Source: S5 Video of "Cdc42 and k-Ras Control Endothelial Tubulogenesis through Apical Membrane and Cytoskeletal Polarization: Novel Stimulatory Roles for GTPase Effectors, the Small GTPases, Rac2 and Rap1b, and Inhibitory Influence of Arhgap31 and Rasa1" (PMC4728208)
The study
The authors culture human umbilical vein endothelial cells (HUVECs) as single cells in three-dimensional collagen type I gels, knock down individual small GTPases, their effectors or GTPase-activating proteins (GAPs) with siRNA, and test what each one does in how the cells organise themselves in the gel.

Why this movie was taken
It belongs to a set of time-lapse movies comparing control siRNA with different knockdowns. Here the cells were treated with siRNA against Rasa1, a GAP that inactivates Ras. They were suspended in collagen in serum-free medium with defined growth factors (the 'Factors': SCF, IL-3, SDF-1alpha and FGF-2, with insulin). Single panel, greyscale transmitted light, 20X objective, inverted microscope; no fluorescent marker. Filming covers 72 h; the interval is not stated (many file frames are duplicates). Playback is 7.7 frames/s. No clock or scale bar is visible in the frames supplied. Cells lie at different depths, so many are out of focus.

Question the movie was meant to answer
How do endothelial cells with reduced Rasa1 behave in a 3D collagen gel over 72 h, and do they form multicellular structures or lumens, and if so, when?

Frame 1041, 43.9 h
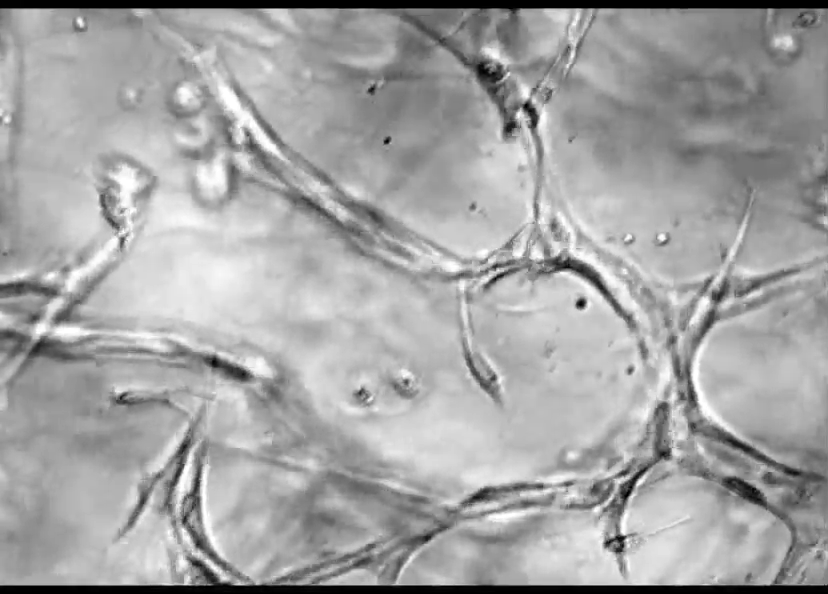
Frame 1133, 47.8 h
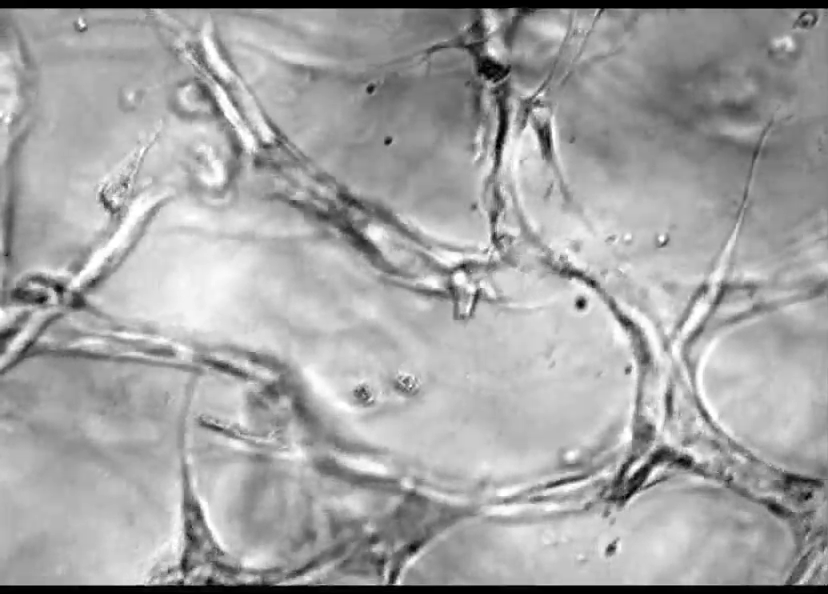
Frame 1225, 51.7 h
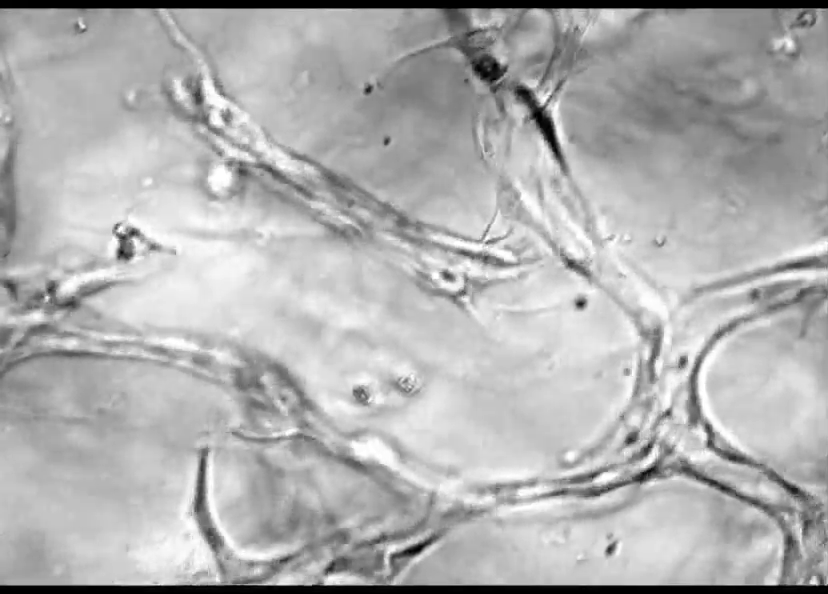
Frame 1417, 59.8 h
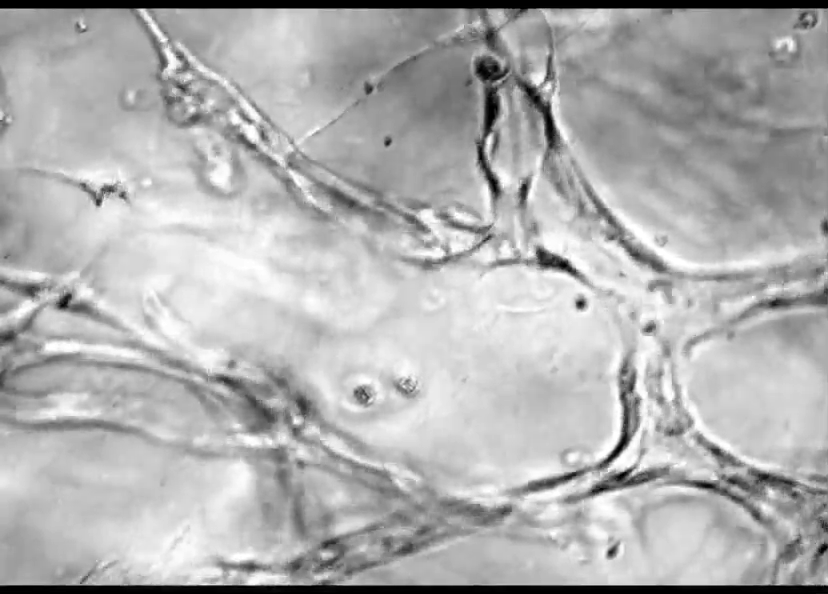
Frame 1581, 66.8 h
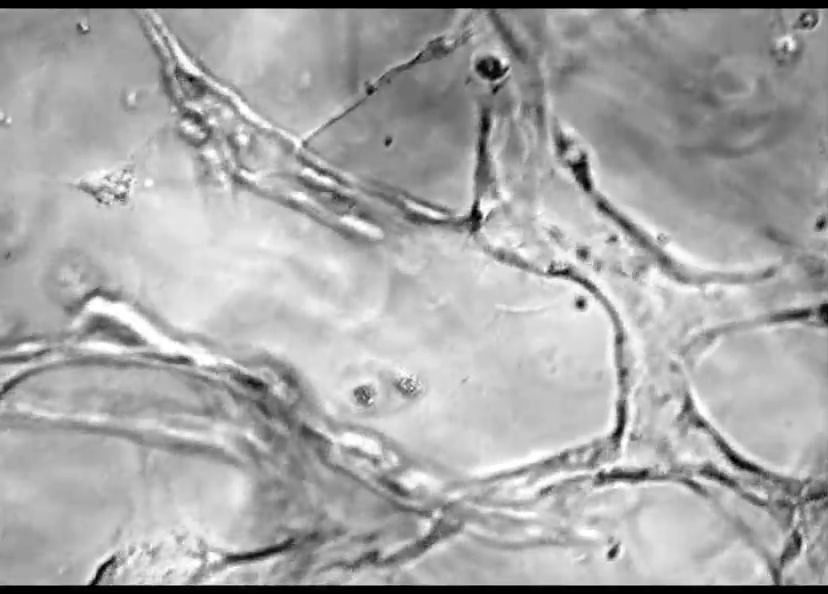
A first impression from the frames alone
A faint thread-like arc stays in the gel for about a day where the hub's lower strand used to be. Seen: at about 32-41 h the hub's lower strand curves through this spot as a dark-edged arc. By 43 h the strand has been drawn upward. A thin, faint arc then lies at nearly the same place beside the fixed speck. It can be followed in most close-ups from about 44-45 h to 67.9 h, although it appears to touch no cell body and the cells above keep rearranging. My notes missed it. Established: retracting endothelial cells can leave retraction fibres, empty basement-membrane sleeves or cut tunnels in the matrix. Inference: this may be a physical record of a pruned connection, either deposited matrix or compacted collagen. No cell is seen reusing it, so any guidance role is a guess. It matters for a Rasa1 knockdown because published mouse work links RASA1 loss to poor collagen IV export, so it would be informative to know whether these cells leave a collagen IV sleeve.

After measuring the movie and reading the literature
Retracting vessel cell leaves a lasting gel trace
In one event in one movie, a strand of a forming vessel network pulled away and a thin line stayed in the collagen close to the strand's last edge for the remaining 29 hours; what the line is made of was not tested.

What the line is made of, whether a space lies beside it and whether Rasa1 matters are untested: there is no stain, depth series or matched control retraction. All claims below rest on one retraction in one Rasa1 siRNA movie.

Endothelial strands building tubes in collagen often let go and withdraw. Here one withdrawal left a visible trace. Until about 42 h the lower strand of the hub bows through the gel beside a fixed speck. Between frames 997 and 1009 its edge lifts, and a thin bright line with a dark lower border is left. No continuous static line is seen earlier, although the strand itself hides the place from about 30 h. From 42.8 to 70 h the line exceeds the 95th percentile of parallel positions in the gel below in every retained frame, and in 88% of frames after that. It is visible in the last frame, at least 29 h after onset.

The strand's dark core lay 4-6 px below the line at 38-40 h but within 0.5-1.5 px at 41.8-42.0 h; the outer edges then differed by 1.5-3 px. The line thus keeps approximately the final outline, not the earlier path. Its position varied by 0.4-0.7 px over about 51-68 h, then appeared 1.5-1.8 px lower relative to the speck, which was itself drifting.

The first reader's statement that nothing touches it is wrong: a veil reaches it at frames 1054-1072 and a process near frame 1129. An upward shift as cells approached occurred in two of three windows, was not clear in the third and could be a brightness bias; coupling is not claimed. No lasting reuse was seen.

None of five other movies gave a confirmed comparable smooth arc, including neither of two controls, but not all detector hits were viewed and in-focus retractions were not counted. Two of five showed different residues: a short line with RhoA siRNA and granules with Arhgap31 siRNA. This neither establishes nor supports a Rasa1-specific effect.

The leading reading is the edge of a cut or compacted channel. The authors and a review describe MT1-MMP-made guidance tunnels. A shed fibre or membrane is a strong rival, and a pre-existing fibre is not excluded. Collagen IV is less likely as the main source because the authors say basement membrane assembly needs pericytes; mouse work linking RASA1 to collagen IV export cannot identify this line. Figs 4 and 5 show no such trace. The new part is one live example of a known kind. Collagen reflection with membrane and collagen IV labels after filmed retractions, in control and Rasa1 siRNA cells, would decide it.

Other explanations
1) Retraction fibre or shed membrane, about 28%. For: remnants after retraction in 2 of 5 other movies. Against: smooth line follows the strand's edge without visible beading or fading. 2) Deposited basement membrane as main source, about 9%. For: empty collagen IV sleeves are known in vivo. Against: source says assembly requires pericytes, absent here; untested by stain. 3) Pre-existing collagen fibre to which the strand stuck, about 7%. For: the strand hid the place for about 12 h. Against: no line before about 30 h, but out-of-focus cells were then nearby. 4) Living thin process at another depth, about 4%. Against: position SD 0.4-0.7 px for about 17 h; for: the late 1.5-1.8 px shift. 5) Optical or compression artefact, about 2%. Against: starts with retraction and persists over many changing frames.

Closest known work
Nearest opened: PMC9441561 (by keyword), a review: endothelial tubes create matrix-free tunnels by MT1-MMP and afterwards migrate and remodel independently of it. Same: lasting matrix spaces in 3D gels. Left as new: a single live transmitted-light example of a line kept close to a withdrawn strand's last edge for 29 h, in 1 event. PMC4728208 (source, opened): same tunnel concept, arc not described in passages read. PMC8876457 (opened by keyword): RASA1 loss retains collagen IV in mouse endothelial cells; Ephb4-deficient retina has more empty collagen IV sleeves, attributed to apoptosis. Differs: in vivo, stained, cell death, EPHB4 for sleeves. PMC9343954 (opened): lymphatic tube regression; no tunnel passage returned. PMC6863948 (listing only): regressed corneal vessels, new sprouting favoured over reuse.

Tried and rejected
First speck tracker used the wrong crop; replaced. The arc template had one stray point near x=541 removed by median filtering. A static-line detector over six movies found the main arc in four successive overlapping windows, but also flagged 21 hits in the other movies combined (6, 0, 3, 8, 4), including out-of-focus cells, so it is not specific. Viewed sites in S1 and S6 were soft or moving cells, and an earlier S6 hit was a living tube. Void test by texture and brightness: inconclusive. Mechanical coupling: 2 of 3 windows moved, 1 did not clearly, and the later shift is confounded by speck drift, so it is not claimed.

